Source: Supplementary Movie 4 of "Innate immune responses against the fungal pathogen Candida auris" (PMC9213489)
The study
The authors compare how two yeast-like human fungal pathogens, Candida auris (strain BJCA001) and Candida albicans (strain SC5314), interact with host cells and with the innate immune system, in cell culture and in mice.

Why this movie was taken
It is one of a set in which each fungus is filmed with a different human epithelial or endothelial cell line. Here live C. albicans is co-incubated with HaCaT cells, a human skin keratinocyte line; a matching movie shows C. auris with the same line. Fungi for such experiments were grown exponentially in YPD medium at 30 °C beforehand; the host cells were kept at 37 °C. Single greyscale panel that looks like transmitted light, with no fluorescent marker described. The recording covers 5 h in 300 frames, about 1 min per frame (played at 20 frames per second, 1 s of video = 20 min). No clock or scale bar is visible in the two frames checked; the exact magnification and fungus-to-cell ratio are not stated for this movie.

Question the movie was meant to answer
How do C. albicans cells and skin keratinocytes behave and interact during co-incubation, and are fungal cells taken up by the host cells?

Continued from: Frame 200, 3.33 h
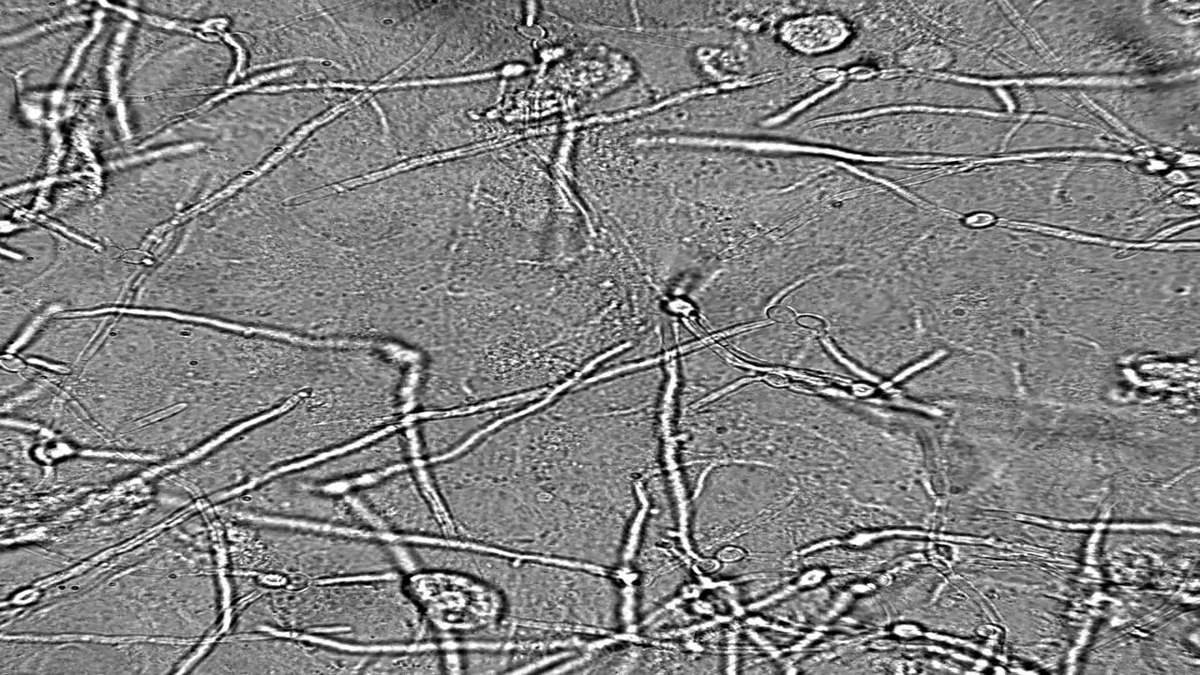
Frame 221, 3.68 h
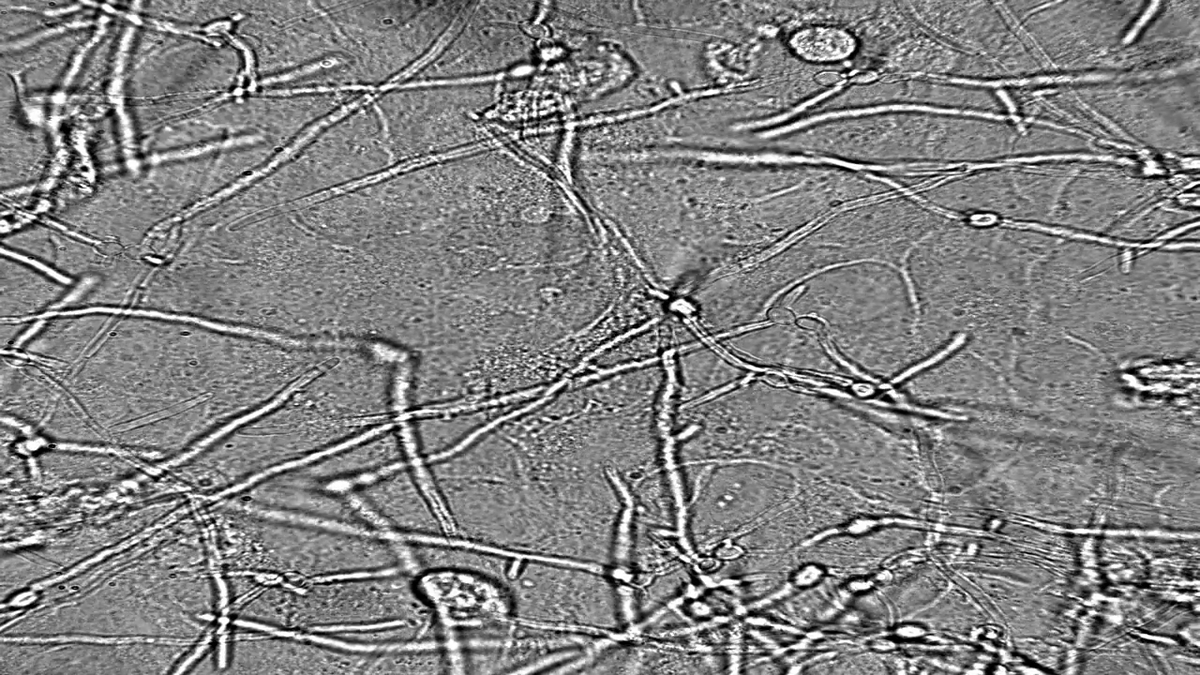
Candida albicans is starting to branch while its tips keep extending, so the mesh is gaining new growth sites. The possible side branch noted on the upper right hypha has lengthened, supporting a true branch. Similar stubs now stand off several other filaments: one on the central colony's downward hypha and others on lower and right-hand hyphae. In other work, such branches arise when subapical compartments re-enter the cell cycle and polarise again near septa, which I cannot resolve here. Established tips gain roughly one to two yeast lengths, and one reaches the central mother-cell cluster.

From about 3.5 h the mother-bud pair beneath the upper right rounded keratinocyte shows a small refractile knob in the gap between the yeasts and that cell. It is probably a new tube seen partly end-on, and it points at the cell's lower edge; the cell still has a smooth, thick rim.

At lower right, a hypha's lengthening front turns faint from about 3.51 h. It may be dipping under the sheet, but tilting out of focus fits equally well. The lower rounded keratinocyte becomes more half-moon shaped beside a hypha, perhaps pressed, adhering or contracting; it does not enclose the filament. The flat sheet shows no general lysis, and I see no uptake.

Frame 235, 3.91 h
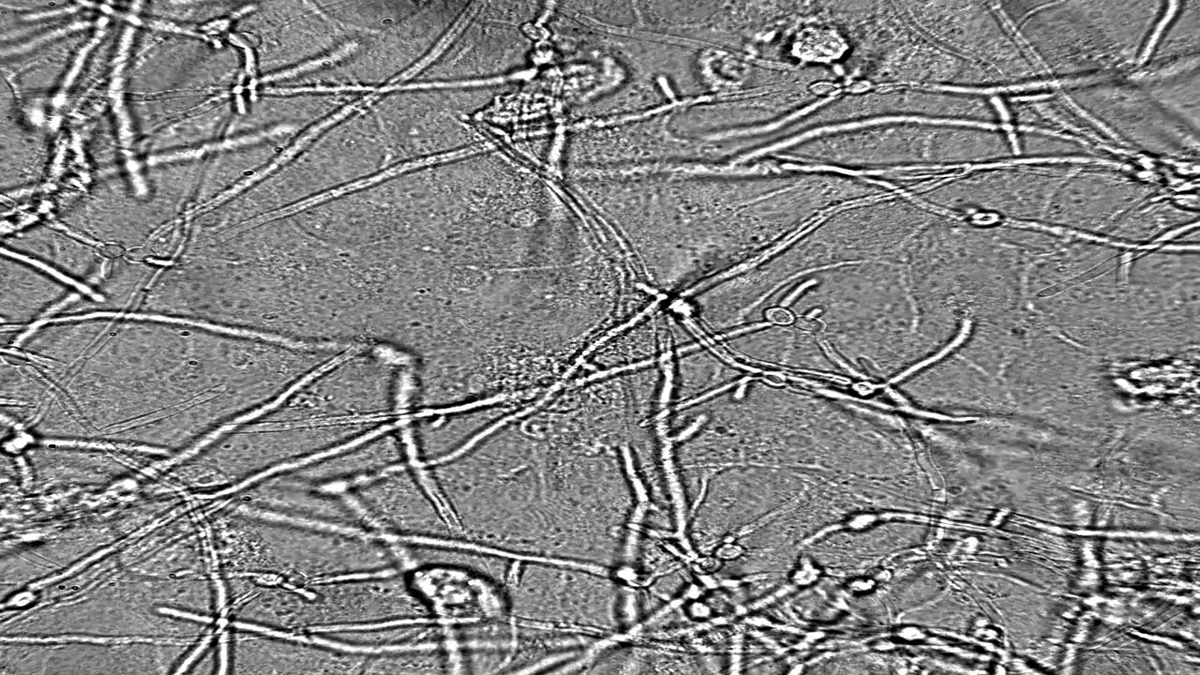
Candida albicans keeps feeding both tips and branches, and one new tube reaches a compromised keratinocyte as that cell deteriorates. The side branch on the upper right hypha has lengthened into a clear lateral filament, and stubs on the upper and central hyphae also grow, confirming that tip growth continues after branching. Main tips gain about one to two yeast lengths.

The upper right rounded keratinocyte begins losing its smooth rim at about 3.76 h, then becomes smaller, granular and irregular. Over the same minutes the knob on the mother-bud pair below it lengthens into a short tube and reaches the cell's lower edge by about 3.9 h. Shrinkage and blebbing during death would fit. Fungal injury is now more plausible because contact and collapse coincide, but the rim falters at about the time of first contact or slightly before it, the cell was already rounded at the start of its visible history, and I cannot tell whether the tip enters it.

Between the upper granular keratinocyte and the central mother cells, a second strand becomes clearer beside an existing hypha, then bends along the granular edge of a flat keratinocyte. This could be local contact guidance, although most hyphae still cross borders freely. The lower half-moon cell still does not enclose its hypha. I see no uptake or general lysis of the sheet.

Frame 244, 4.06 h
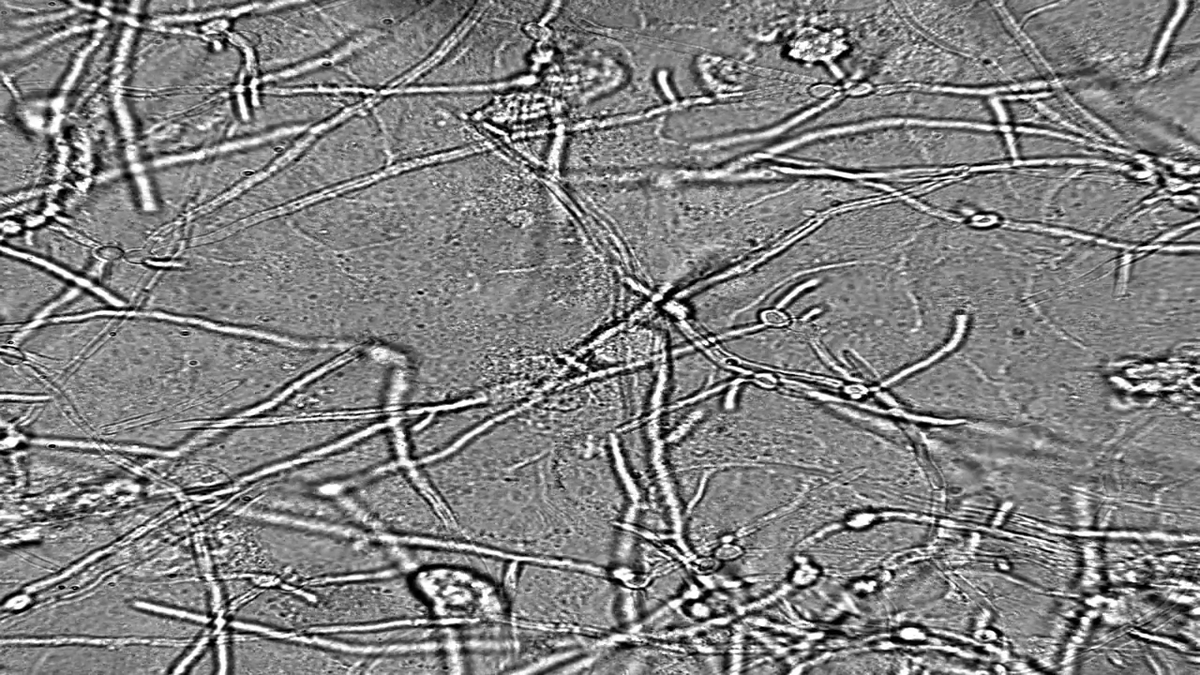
Candida albicans keeps extending at its tips, and the mesh tightens by growth and slow tilting. At left, a descending hypha closes the remaining gap and reaches a long transverse hypha by about 4.0 h; whether it stops or will cross is not yet clear. Other tips, including the neighbouring vertical one and a lower-left one, gain up to about one yeast length in 0.15 h, so the pace has not clearly slowed. Short side branches on the right and central filaments lengthen slightly.

The central colony's arm over the granular keratinocyte realigns gradually, and a short cross-projection sharpens at its end. Growth and slow tilting of a poorly anchored hub would both fit. In the angle between this arm and the transverse filament, a granular patch with a pale edge becomes distinct; it is probably host cytoplasm bulging up or being drawn toward the hub, though it could simply have come into focus.

The upper right keratinocyte remains irregular and lobed, consistent with continuing death, and the short tube from the yeast pair lengthens against its lower edge. The half-moon cell holds its shape without enclosing its hypha. The flat sheet shows no general lysis, and I see no uptake.

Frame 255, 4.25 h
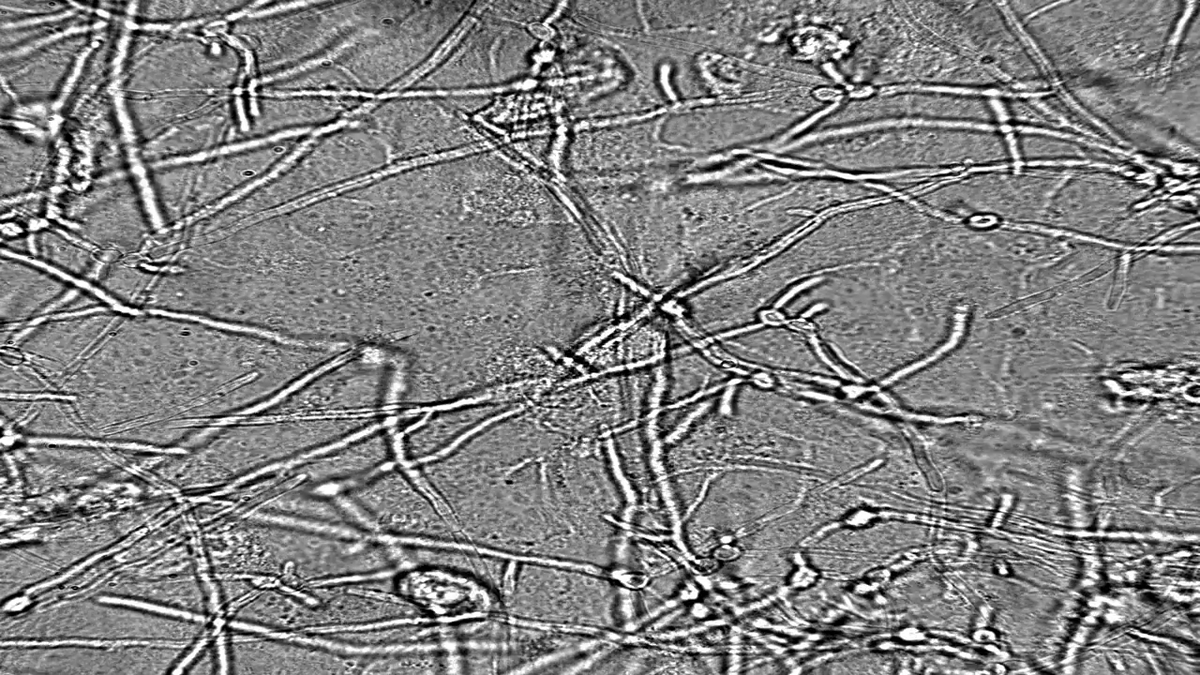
Candida albicans still feeds its hyphal tips, with no clear slowing. The vertical hypha at upper left gains about one yeast length and reaches the filaments below it. The tip running outward at lower left gains slightly more. The descending left hypha still ends at the transverse filament with no clear segment beyond it, so crossing is undecided. On the central colony's arm over the granular keratinocyte, a short cross-projection lengthens, probably a branch, though tilting into focus could exaggerate it. Several blurred filaments also sharpen, so attachment is still partial.

Fine strands now converge on the central hub from the direction of the upper granular keratinocyte, running beside hyphae that reached the hub earlier. They may be hyphal walls and their optical fringes, or host membrane and retraction fibres pulled taut; nothing here separates these.

The lower rounded keratinocyte flattens from a half-moon into a narrower lens and loses some of its thick refractile rim, its flat side lying along a hypha. Pressure from hyphae, contraction or death-related volume loss could do this; it still does not enclose a filament. The upper right keratinocyte looks more fragmented beside the lengthening short tube, supporting continuing death. The flat sheet shows no general lysis and no demonstrable uptake.

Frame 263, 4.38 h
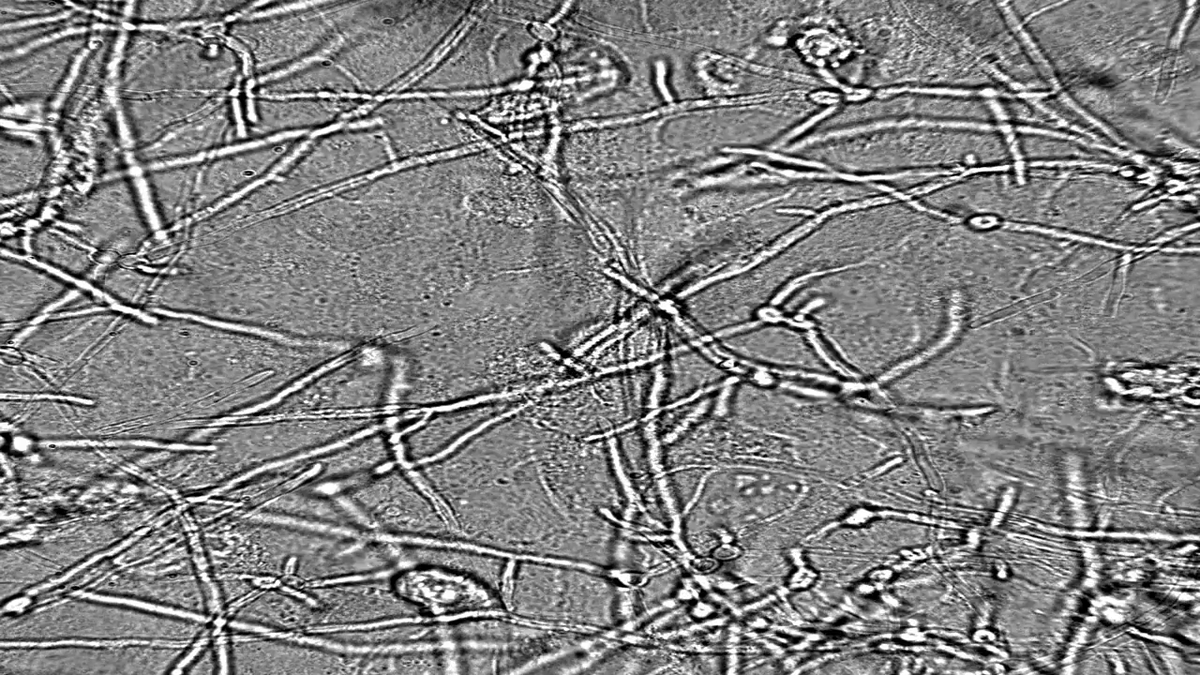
Candida albicans is still extending at its tips, and this interval settles one open question: the descending left hypha has crossed the transverse filament. From about 4.30 h a short end shows beyond the crossing, and by 4.38 h it projects about one yeast length. Contact delayed it briefly at most, and it probably passed above or below. Several other left-hand tips also gain up to about one yeast length, so growth continues without clear slowing. A small knob on an upper right hypha may be a new branch, and short side branches elsewhere lengthen slightly.

Beside the central descending hyphae, a flat keratinocyte shows a cluster of rounded granules that becomes distinct late in the interval. These could be vacuoles from stress, or nucleoli and other contents coming into focus. The lens-shaped keratinocyte is nearly unchanged and does not enclose a filament. I see no demonstrable uptake and no general lysis.

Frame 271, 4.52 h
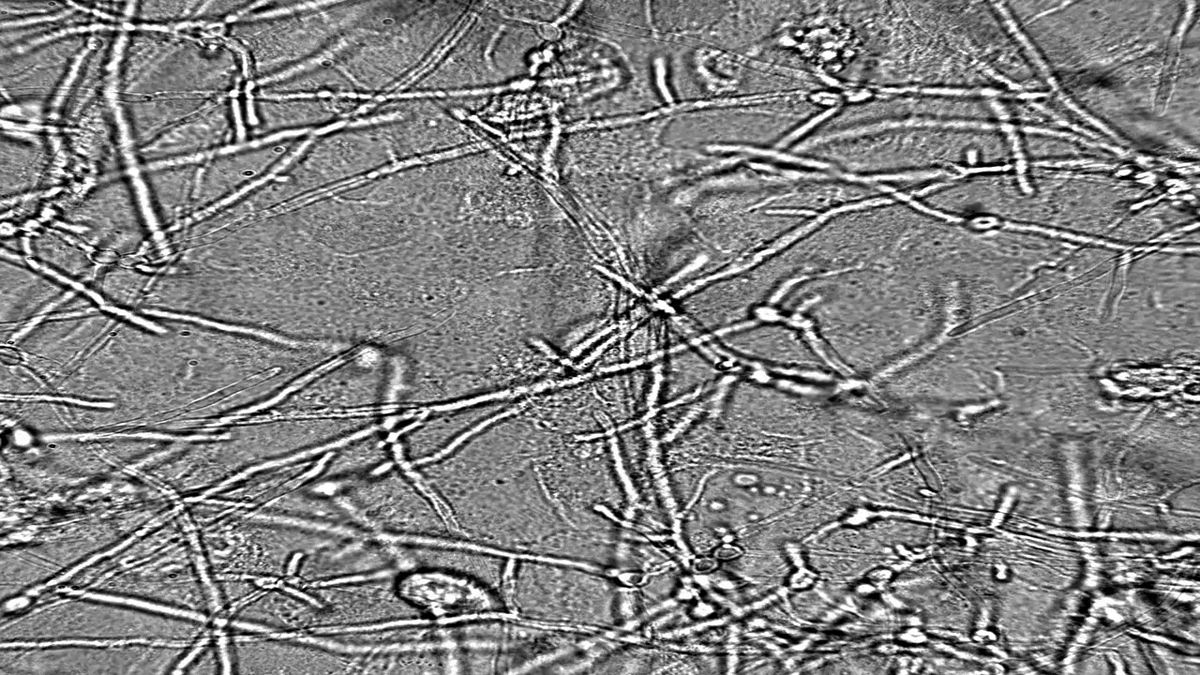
Candida albicans keeps extending at its tips and branching, while one flat keratinocyte shows what looks like growing vacuoles. Beside the central descending hyphae, the small granules seen in that cell become fewer, larger, smooth round bodies from about 4.43 to 4.52 h, and more appear toward the neighbouring yeasts. This favours vacuoles that swell or fuse over nucleoli, although a focus change could add to it. Stress, fungal injury or fluid uptake could be the cause; none contains a visible fungus, so this is not evidence of engulfment.

The knob on the upper right hypha has lengthened into a short side branch, and left-hand tips gain up to about one yeast length. Two arms of the central colony change in focus: one sharpens, while the rightward one fades along its middle and its end looks bent, so the colony is probably still tilting.

The upper right keratinocyte is now a granular cluster with little rim left, consistent with continuing death. The lens-shaped cell is nearly unchanged, and the sheet shows no general lysis.

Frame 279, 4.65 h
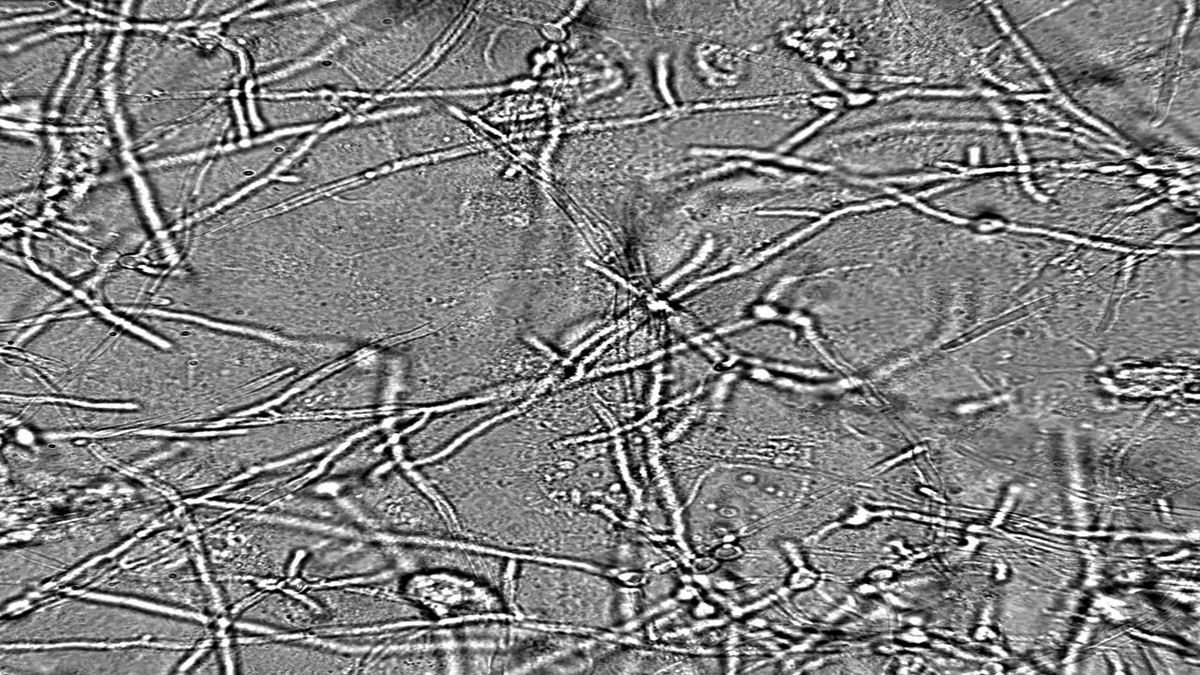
A second flat keratinocyte now shows damage, while Candida albicans keeps extending at its tips. On the left flank of the central descending hyphae, this cell has a thin, smooth curved border until about 4.53 h. From about 4.57 h the border breaks into a ragged line of granules, and by 4.65 h small rounded bodies crowd the strip between border and hyphae. Similar beads appear at the same time in a granular strip on the other side of the hyphae, along the far border of the vacuole-bearing cell, so one cell beneath the hyphae or two neighbours may be affected.

Membrane blebbing would fit. In oral epithelial cells, the hyphal toxin candidalysin causes calcium influx, loss of cortical actin and blebbing, most clearly along long invasion pockets that take 4 to 6 h to form [PMC8755444]. The timing here is similar, and hyphae lie across the cell, but neither toxin nor a pocket is shown.

In the vacuole-bearing cell, the round bodies persist but look smaller and fainter, so my suggestion of continued swelling or fusion is weakened; focus may have exaggerated it. Several left-hand tips and the central colony's short arm gain up to about one yeast length. The rightward arm's bent end fades further, consistent with tilting. The damage remains local, and I see no fungus enclosed by a host cell.

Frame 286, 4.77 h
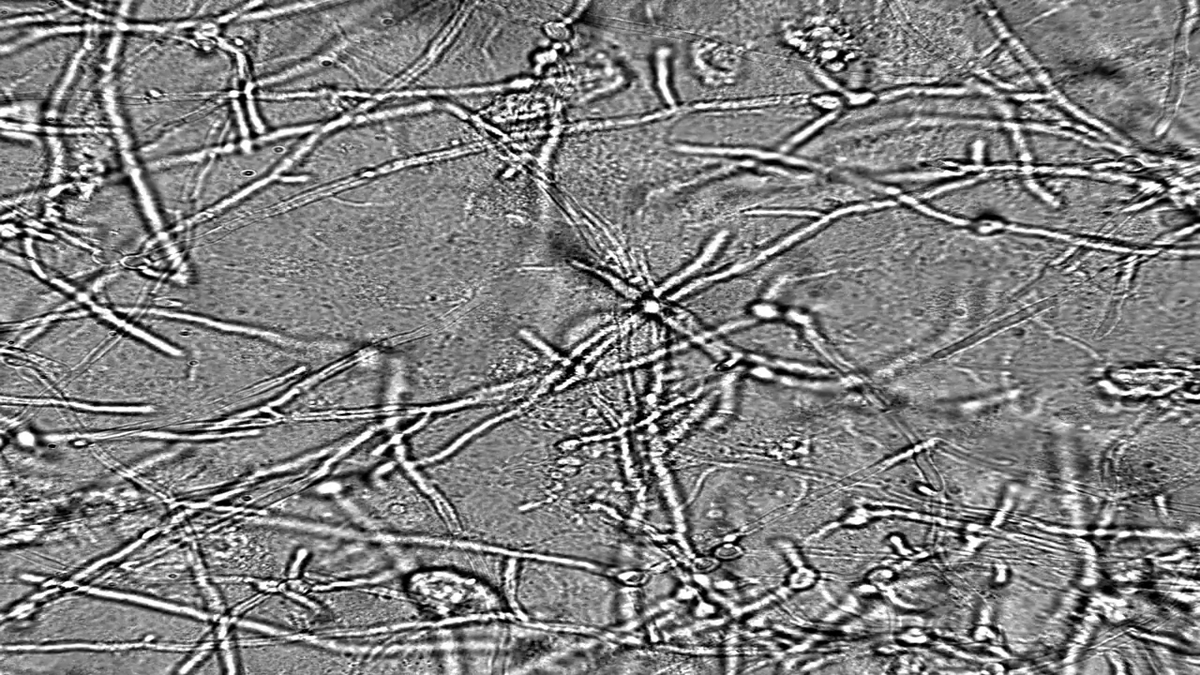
Blebbing of the flat keratinocyte margin left of the central descending hyphae continues in bursts, and a second host cell changes shape nearby. The rounded bodies at the margin thin out by about 4.72 h, leaving refractile beads and thin strands; by 4.77 h a fine process reaches outward from the edge. Active blebbing with partial retraction fits better than simple collapse, and its cause remains unproven. Across the hyphae, the granular strip condenses into a beaded clump along the far border of the vacuole-bearing cell, whose round bodies fade further.

Toward the right margin, a flat keratinocyte develops a set of concentric rings around a darker spot, and a hypha bends around its flank. Such rings would fit a surface rising into a dome, as when a cell swells or rounds up; the bent hypha may be following or pressing on its edge, but swelling is not measured here.

The central colony pivots gradually: a blurred projection swings around the mother cells toward the short arm, and the strands converging on the hub spread into a clearer fan. Retraction fibres or membrane folds under tension are possible, but part of the fan runs on from hyphae. Candida albicans still extends several left-hand and upper right tips by up to about one yeast length. I see no enclosed fungus and no general lysis.

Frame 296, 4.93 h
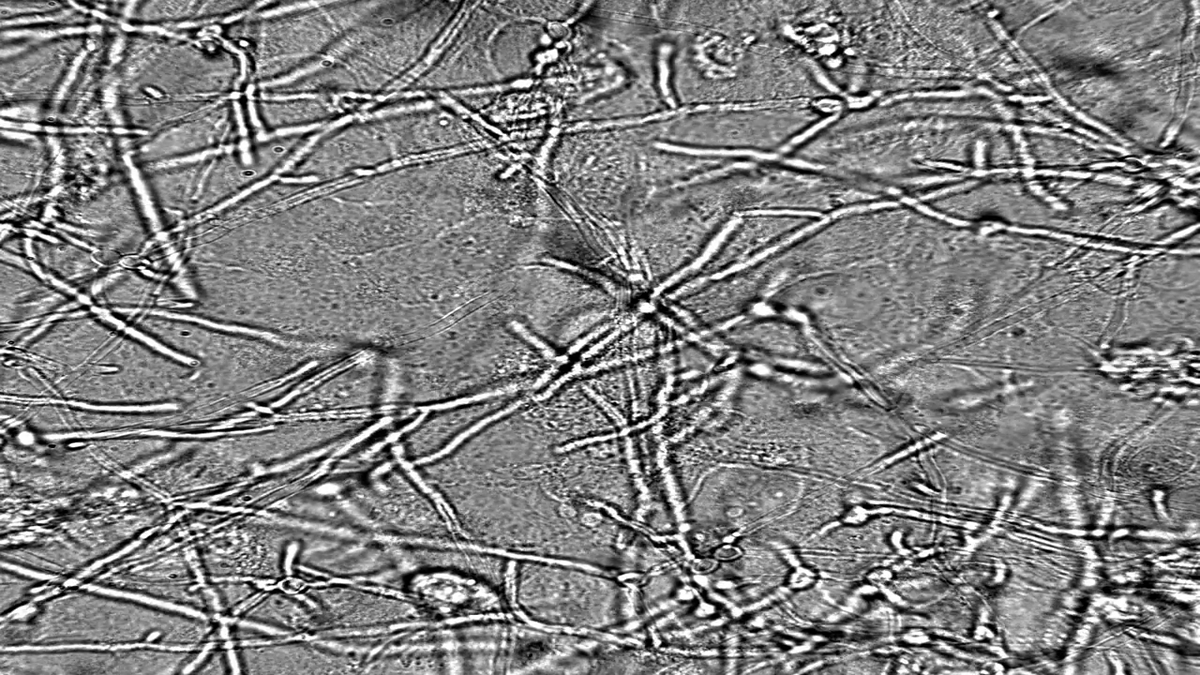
The blebbing keratinocyte margin beside the central descending hyphae flares once more and then clears. Refractile beads crowd it at 4.80 to 4.82 h, one riding on a fine process beyond the edge. Most then vanish by about 4.85 to 4.88 h, leaving thin curved strands and a few pale round bodies. Bleb collapse or shedding with edge retraction would fit. A cross-hypha that had rounded bodies around its end now shows a clean tip. The granular clump on the other side of the hyphae elongates and fades over the same minutes, as if both sites shared one episode.

At the right margin, a hyphal tip closes on the tapered end of an elongated refractile keratinocyte. The tip comes within about one tube width by about 4.83 h; from about 4.90 h the cell loses its smooth rim, becomes granular and shifts toward the tip, so that the two meet by 4.93 h. Membrane failure during death is plausible. Contact and collapse are close in time, but the cell had been refractile since the start, so the tip need not be the cause.

Candida albicans still extends: the central colony's short arm reaches the end of a nearby filament, and left-hand tips gain up to about one yeast length. The hub's strand fan and the ringed, dome-like cell persist. No fungus is demonstrably engulfed.

